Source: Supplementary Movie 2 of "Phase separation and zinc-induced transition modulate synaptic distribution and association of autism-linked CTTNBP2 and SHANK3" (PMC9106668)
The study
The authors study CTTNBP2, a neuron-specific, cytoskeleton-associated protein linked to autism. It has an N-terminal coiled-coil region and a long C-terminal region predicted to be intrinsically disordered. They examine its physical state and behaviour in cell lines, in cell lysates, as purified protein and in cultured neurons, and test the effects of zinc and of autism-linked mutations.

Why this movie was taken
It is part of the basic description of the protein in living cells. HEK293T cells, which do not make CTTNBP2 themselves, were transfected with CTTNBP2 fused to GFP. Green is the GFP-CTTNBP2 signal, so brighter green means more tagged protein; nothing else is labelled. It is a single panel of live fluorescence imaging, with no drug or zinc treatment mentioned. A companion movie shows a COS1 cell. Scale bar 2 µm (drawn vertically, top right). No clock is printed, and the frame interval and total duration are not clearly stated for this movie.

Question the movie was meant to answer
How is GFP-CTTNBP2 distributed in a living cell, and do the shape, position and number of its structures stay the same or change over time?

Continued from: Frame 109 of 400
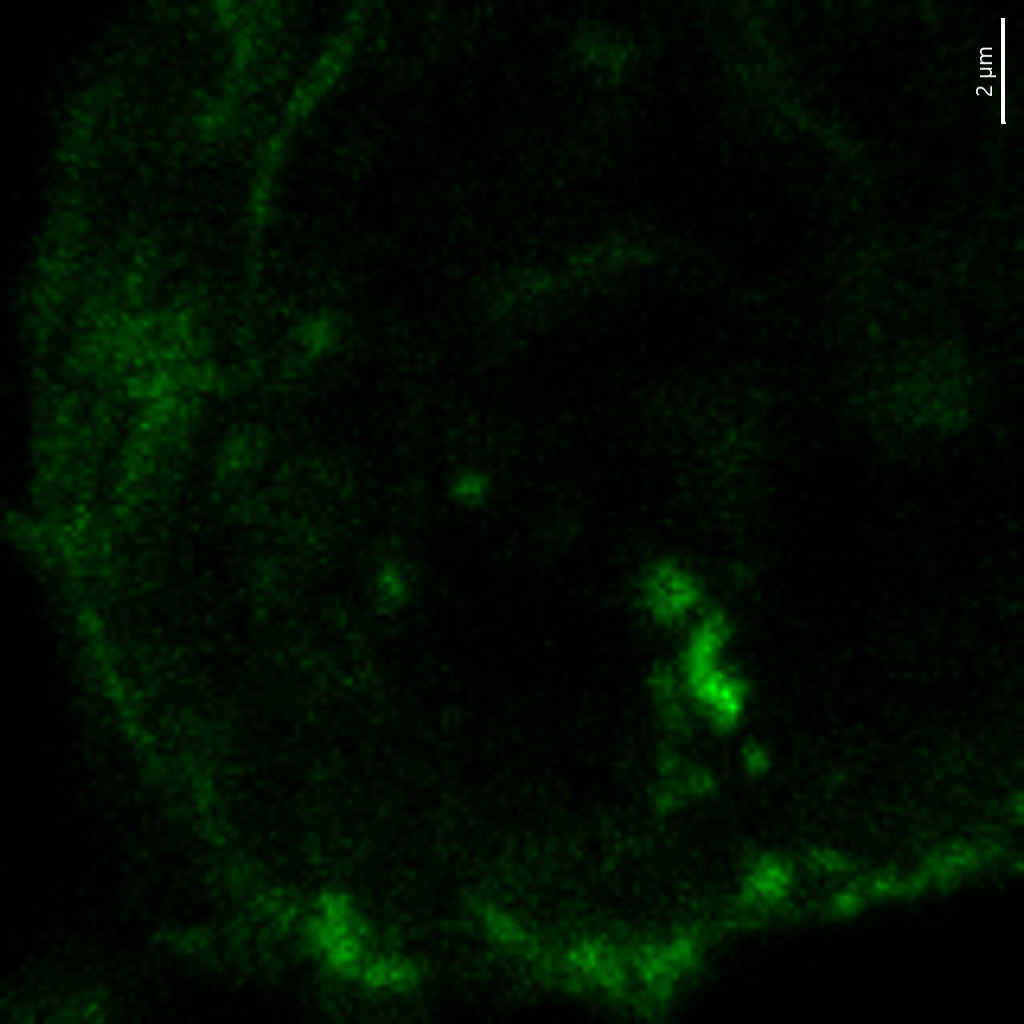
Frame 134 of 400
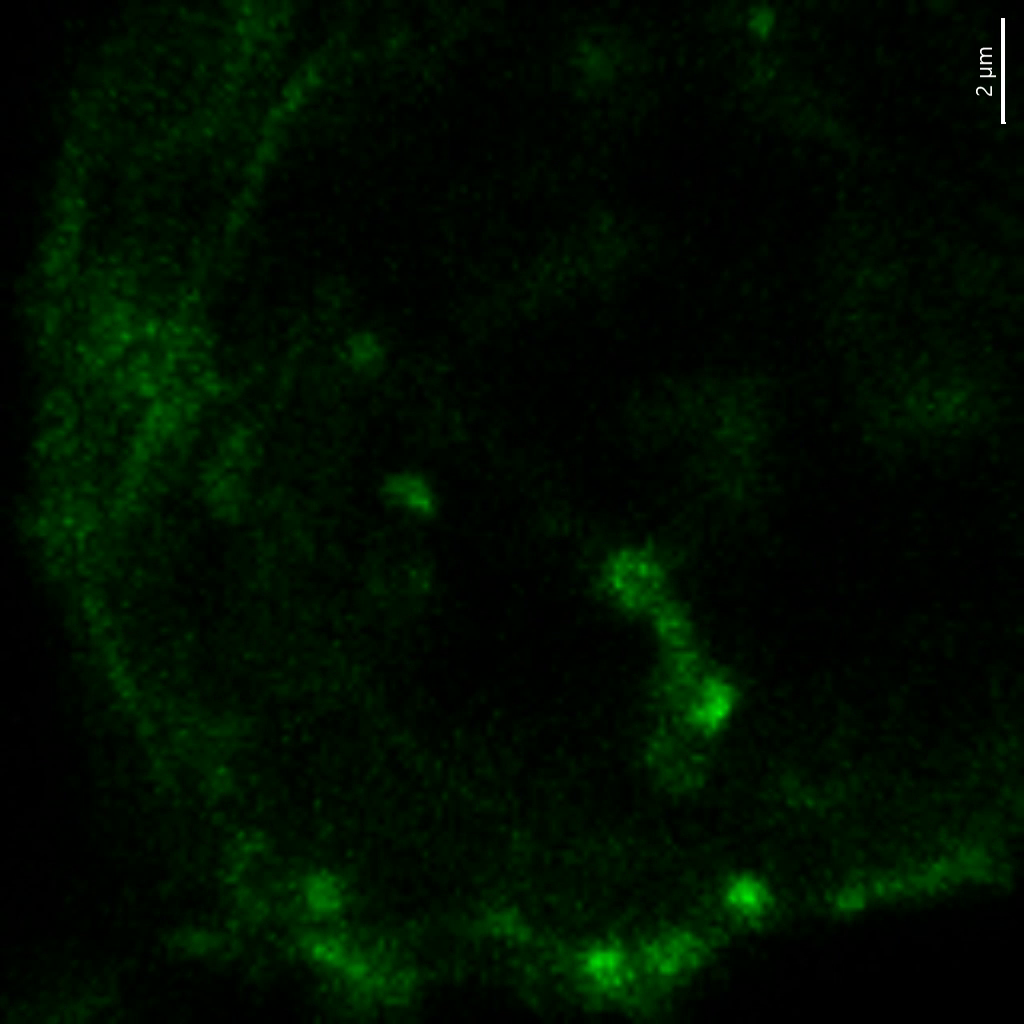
CTTNBP2's large assembly reconnects and is then drawn into a dumbbell, again pointing to soft, cohesive material under local pulling. The near-gap below the largest lobe closes early, and material gathers in a compact lobe at the other end. The linking strand then narrows and lengthens slightly as the largest lobe shifts about 0.7 µm, and later grows broader and dimmer, while the flank fills in below. The neck was therefore not about to break, although tilt could mimic some of this. The punctum beside the assembly fades without visibly joining.

At the cortex, the clump facing the assembly loses its spread toward the band and becomes a compact, nearly round body. A neighbouring clump gives off a rounder body, with a narrow gap. This is the best hint so far of liquid-like relaxation, but detachment from cortical actin, or a change in focus, could also explain it.

The rod's presumed remnants part company: the brighter one moves just over 1 µm toward the far edge, while the other shifts only about 0.3 µm and fades into a faint doublet, through dispersal or loss of focus. Such unequal movement favours local transport over drift.

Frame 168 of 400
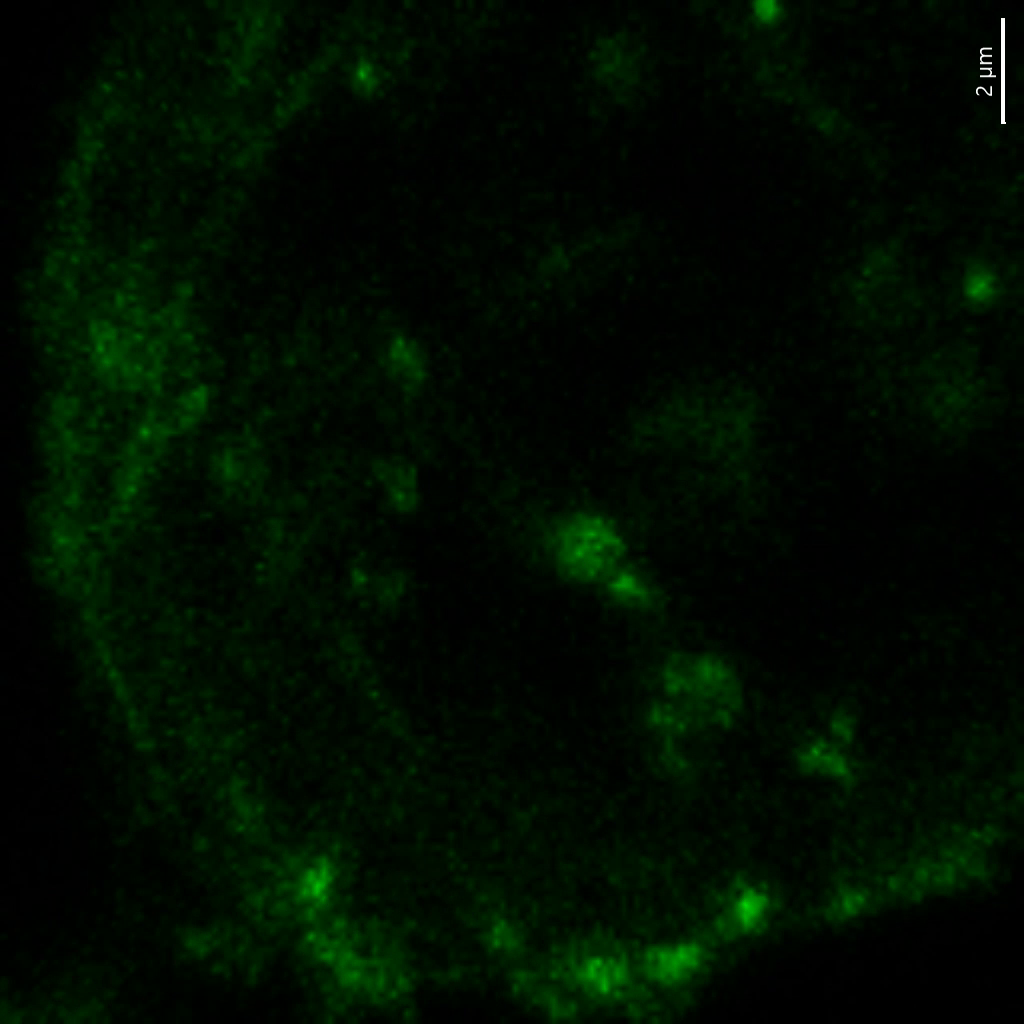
CTTNBP2's large assembly now comes apart at its neck, as expected if soft material is held at one end and pulled at the other. The linking strand thins, then opens soon after, and the gap widens to about 1 µm as the largest lobe moves away by a similar distance. The strand's stump stays on that lobe and gathers into a bead. The other half barely moves but loses its bright core, spreading into a dimmer, partly hollow body. Rotation out of focus could contribute, and earlier links reformed, so separation may not be permanent.

A separate bright punctum gives the clearest sign of transport so far: it enters on the far side of the dark interior, travels almost 4 µm inward within about eight frames, reverses, and returns more slowly for nearly 3 µm on a path within about 0.5 µm of the first. This probably reflects motors on a microtubule.

At the cortex, the two rounded bodies become irregular and reconnect to neighbouring clumps, weakening my hint of liquid-like relaxation. An irregular body also appears between the assembly and the cortex, perhaps from another focal plane.

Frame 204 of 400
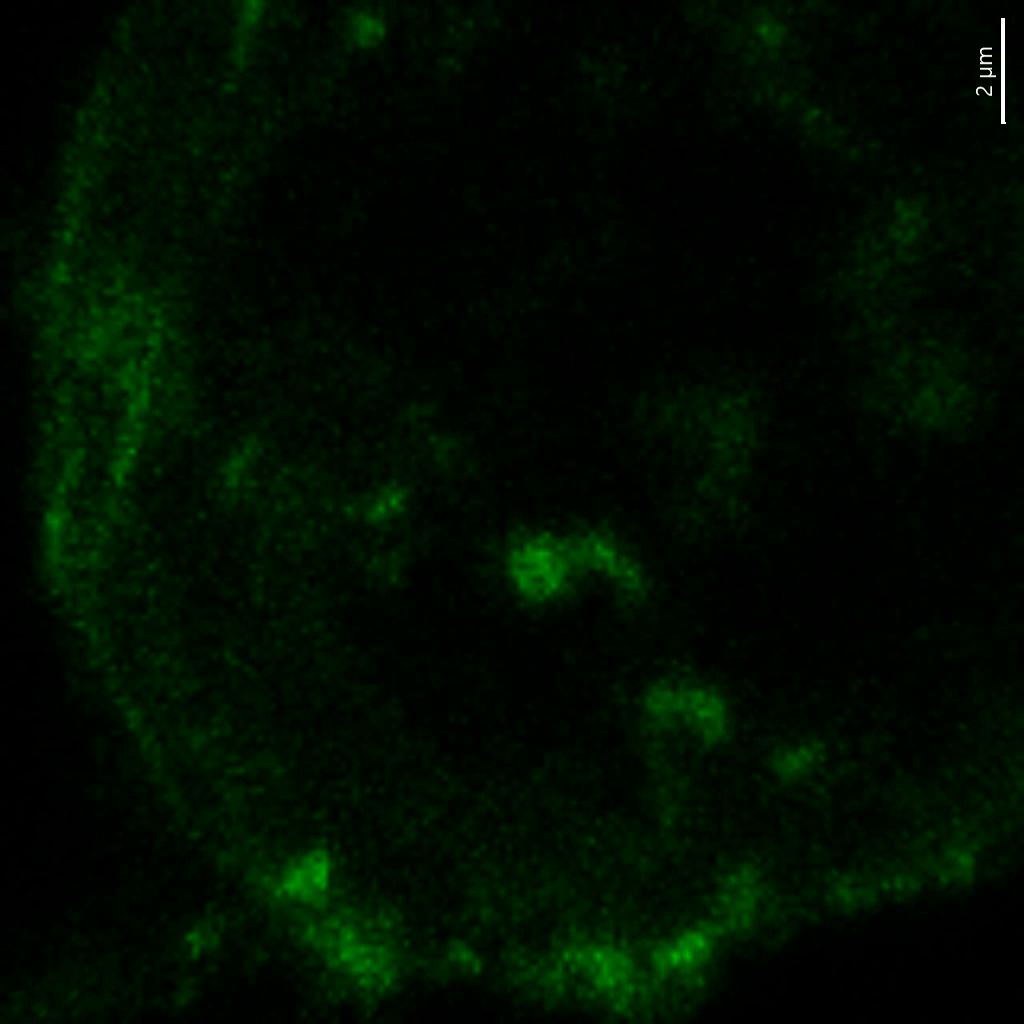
CTTNBP2's largest lobe keeps moving away from its former partner, while the stump it carried is drawn into a tail. The lobe shifts about 1 µm, but the tail's tip stays near its starting place, as if held there, so the bead becomes a curved strand nearly 1.5 µm long. This again suggests soft, cohesive material moved and held at different points, probably by unlabelled cytoskeleton or membrane. The gap widens to about 1.5 µm and does not close, making this the most lasting separation so far.

The other half first contracts from its hollow form into a compact lobe with a faint trailing tail, then opens into an arch. That temporary compaction does not amount to liquid-like relaxation, and tilt could contribute. The irregular body beside it loses its fork, becomes compact, then elongates again.

The punctum that shuttled earlier pauses for about 25 frames, then runs inward again by about 2 µm and dims, a second trip along the same track.

At the cortex, one bright compact clump spreads and dims in place. The band beyond it has now lost nearly half its early signal, while other clumps keep theirs. The dark interior dims over the same frames, so a slow change of focus may contribute. Near the far edge, CTTNBP2 still follows smooth lines, consistent with filament or membrane binding.

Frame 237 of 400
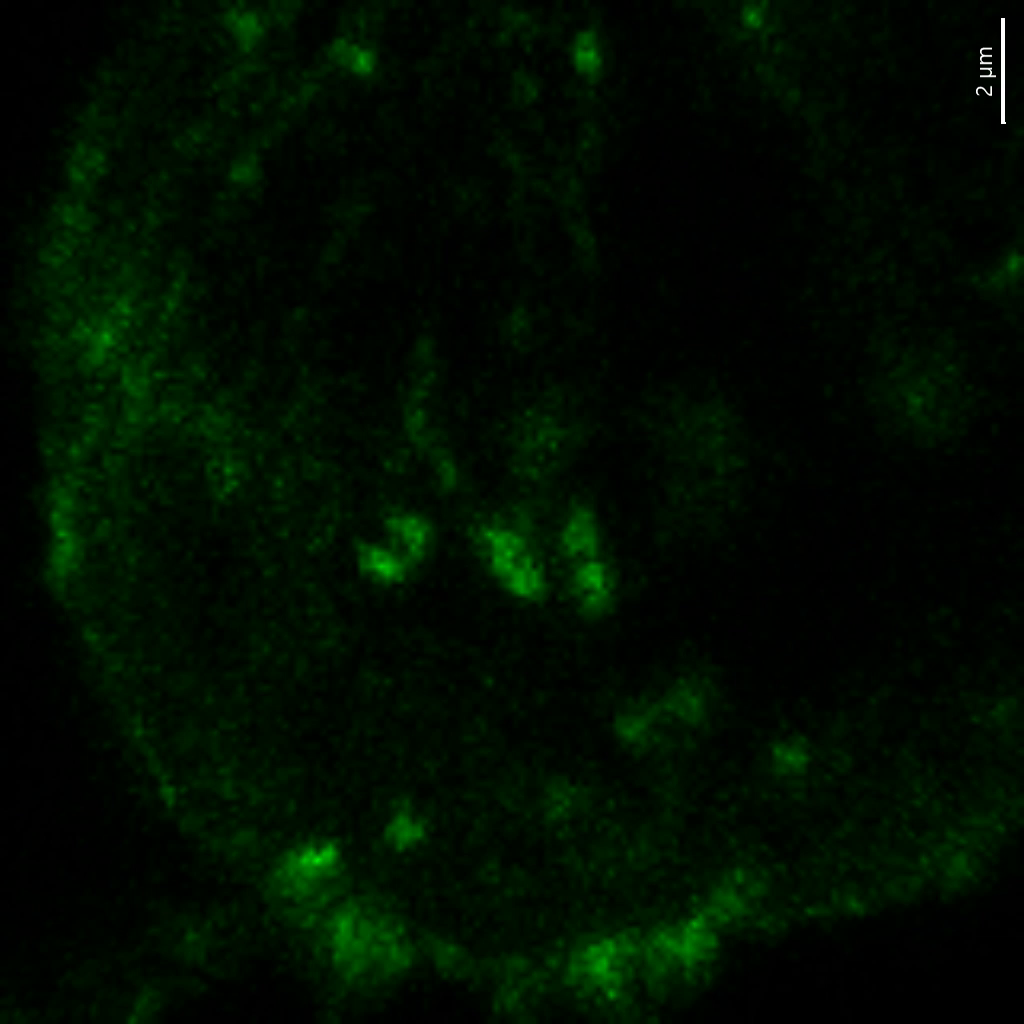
CTTNBP2's largest lobe first gathers its tail back in: the strand shortens, thickens and blends into the lobe, leaving a broad oval body about 2 µm long. Its tip has probably been released, so cohesion could now draw the material together, the clearest compaction yet, though the tail's dimming also allows tilt. The former partner changes from an arch to a bent bar and stays separate. The rod's presumed remnant becomes a compact punctum, moves about 0.6 µm and then blurs into a faint body. On the far side of the dark interior, the punctum that had shuttled sharpens again and travels outward by just over 2 µm, so it has now reversed repeatedly, as expected of bidirectional transport.

Only in the very last frame, a curled body replaces the remnant and two elongated bodies replace the oval lobe. New puncta and thin strands appear in the dark interior, while the far-edge lines lose sharpness. So much change in one step points to a focus shift or recording gap, so I cannot call it fission. The persisting cortex, bent bar and neighbouring body favour a shift to a nearby plane, perhaps passing over or under the nucleus.

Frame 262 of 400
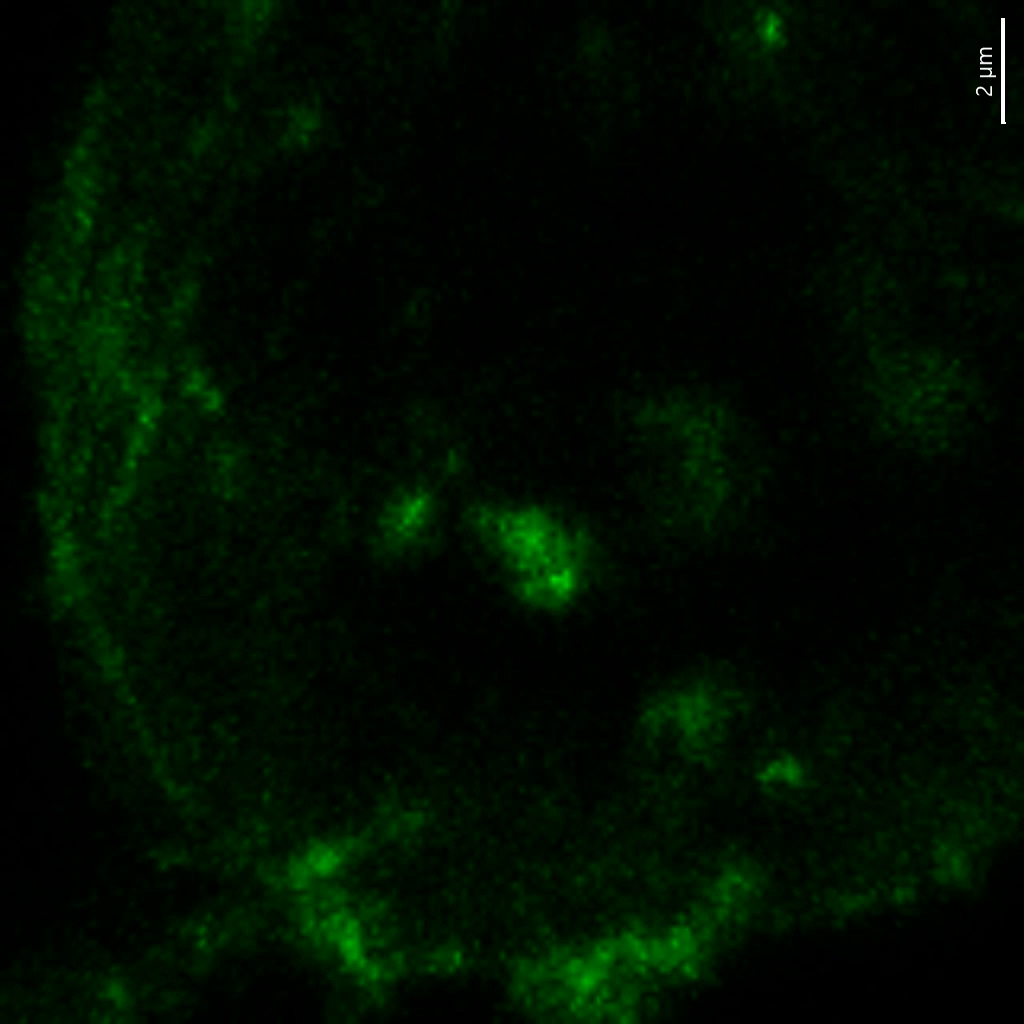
CTTNBP2's main assembly is compacting into one body, probably through cohesion among its parts. The two elongated bodies give way almost at once to a single bent, two-lobed mass, just as the interior puncta and strands vanish. This return supports the focus-shift explanation, so I would not count it as fusion. The notch between the lobes then fills more slowly, leaving a broad oval about 2.5 µm long. A bright spot persists at one end and the outline stays uneven, so any relaxation is incomplete; slight tilt could contribute.

The neighbouring body keeps changing, from bar to compact lobe to arch, compact again, then hollow, while hardly moving. This suggests a deformable body tethered in place. The curled body narrows to a compact punctum.

Near the far edge, nearly parallel lines of CTTNBP2 sharpen, again consistent with binding along filaments or membrane folds. The cortical clump ends with a faint inward extension, but nothing detaches.

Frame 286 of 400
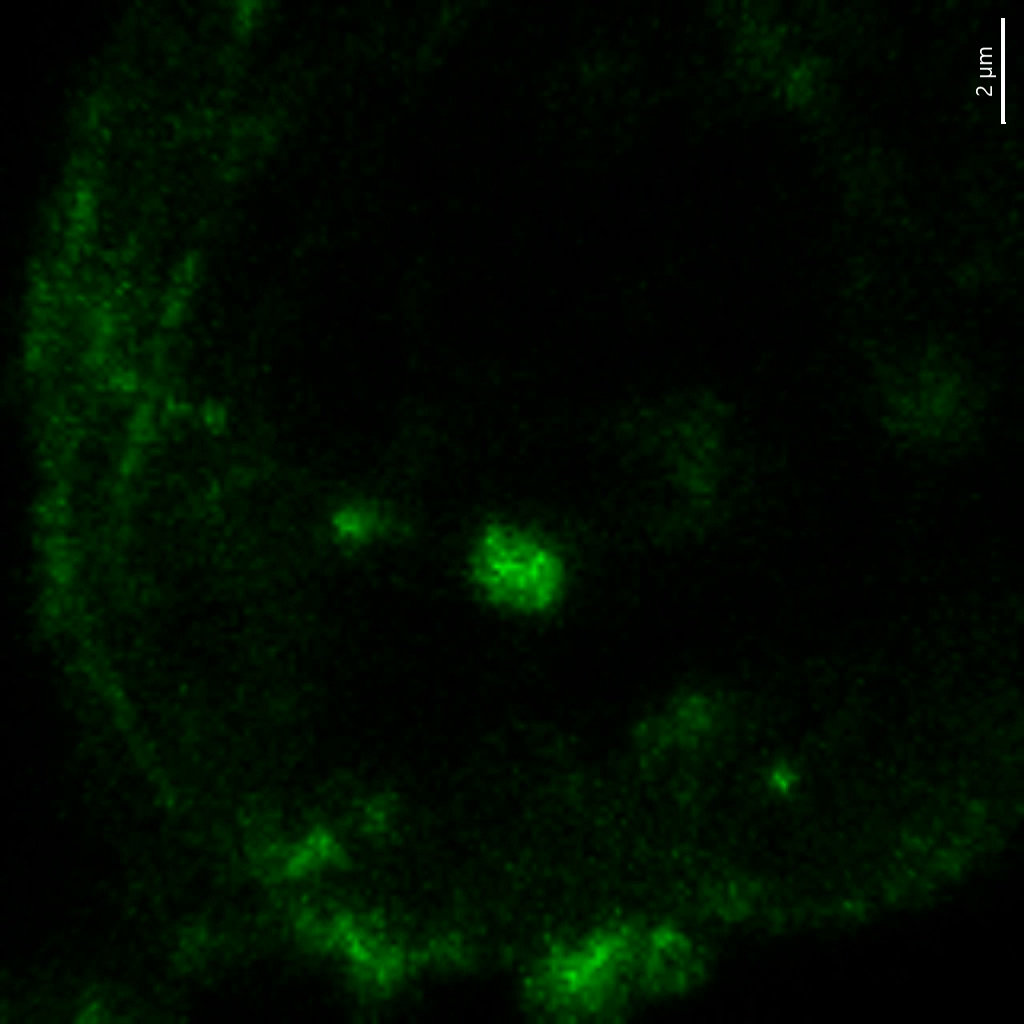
CTTNBP2's main assembly shortens gradually and ends nearly round, but the movie does not show that it is compacting. Its outline alternates between notched and smoother as its length falls from about 2.4 to 2.1 µm; late in the stretch it broadens to about 2.0 by 1.7 µm. The area it covers stays nearly the same while its summed signal rises by about a quarter, so more of its protein has probably come into focus, as when an elongated body turns end-on. Cohesion after release from a tether could still add to the rounding, but the edge remains uneven. One round moment does not establish a liquid state.

The cortical clump's inward extension first gathers into a small, dim body across a gap. The clump's inner part then draws into a short rod, nearly separated from the part at the edge. The neighbouring cortical clump loses its arm and ends as two touching bodies. These clumps therefore remodel in place, perhaps as cortical actin shifts.

The remnant-derived punctum moves about 1 µm toward the far edge, while the one nearer the cortex stays put, again suggesting local transport and tethering. CTTNBP2 briefly traces a longer line near the far edge, consistent with filament binding.

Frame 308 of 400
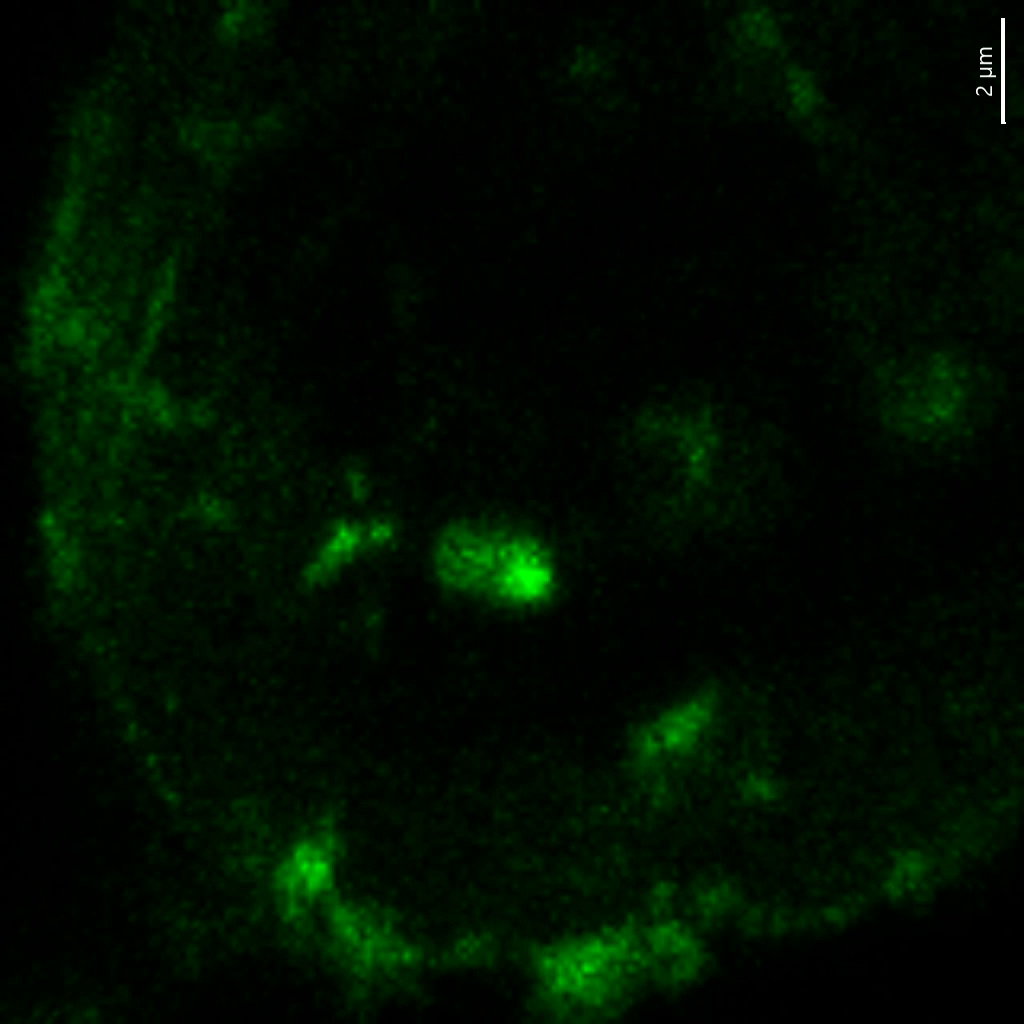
CTTNBP2's main assembly does not stay round: a notch opens in one side, two lobes reappear, and the body lengthens from about 2.0 to 2.4 µm, ending with a dense lobe beside a dimmer one. The roundness I reported was therefore temporary. It was probably an elongated body seen nearly end-on, or lobes pressed together without fully blending. Renewed pulling could also reshape it, but a freely relaxing drop would be expected to stay round.

The remnant-derived punctum becomes forked, then draws out into a beaded streak almost 2 µm long, suggesting soft material spread along a filament or membrane. At the cortex, the small body merges visually with the short rod, which then contracts into a compact clump and reconnects with the part at the edge, so the earlier separation was reversible. The body between the assembly and cortex looks like a brighter wedge in the last frame, but it, the main assembly and the dark interior all brighten in that single step, so a small focus shift explains it better than tightening; it again hardly moves. A straight line of CTTNBP2 near the far edge persists, supporting filament or membrane binding.

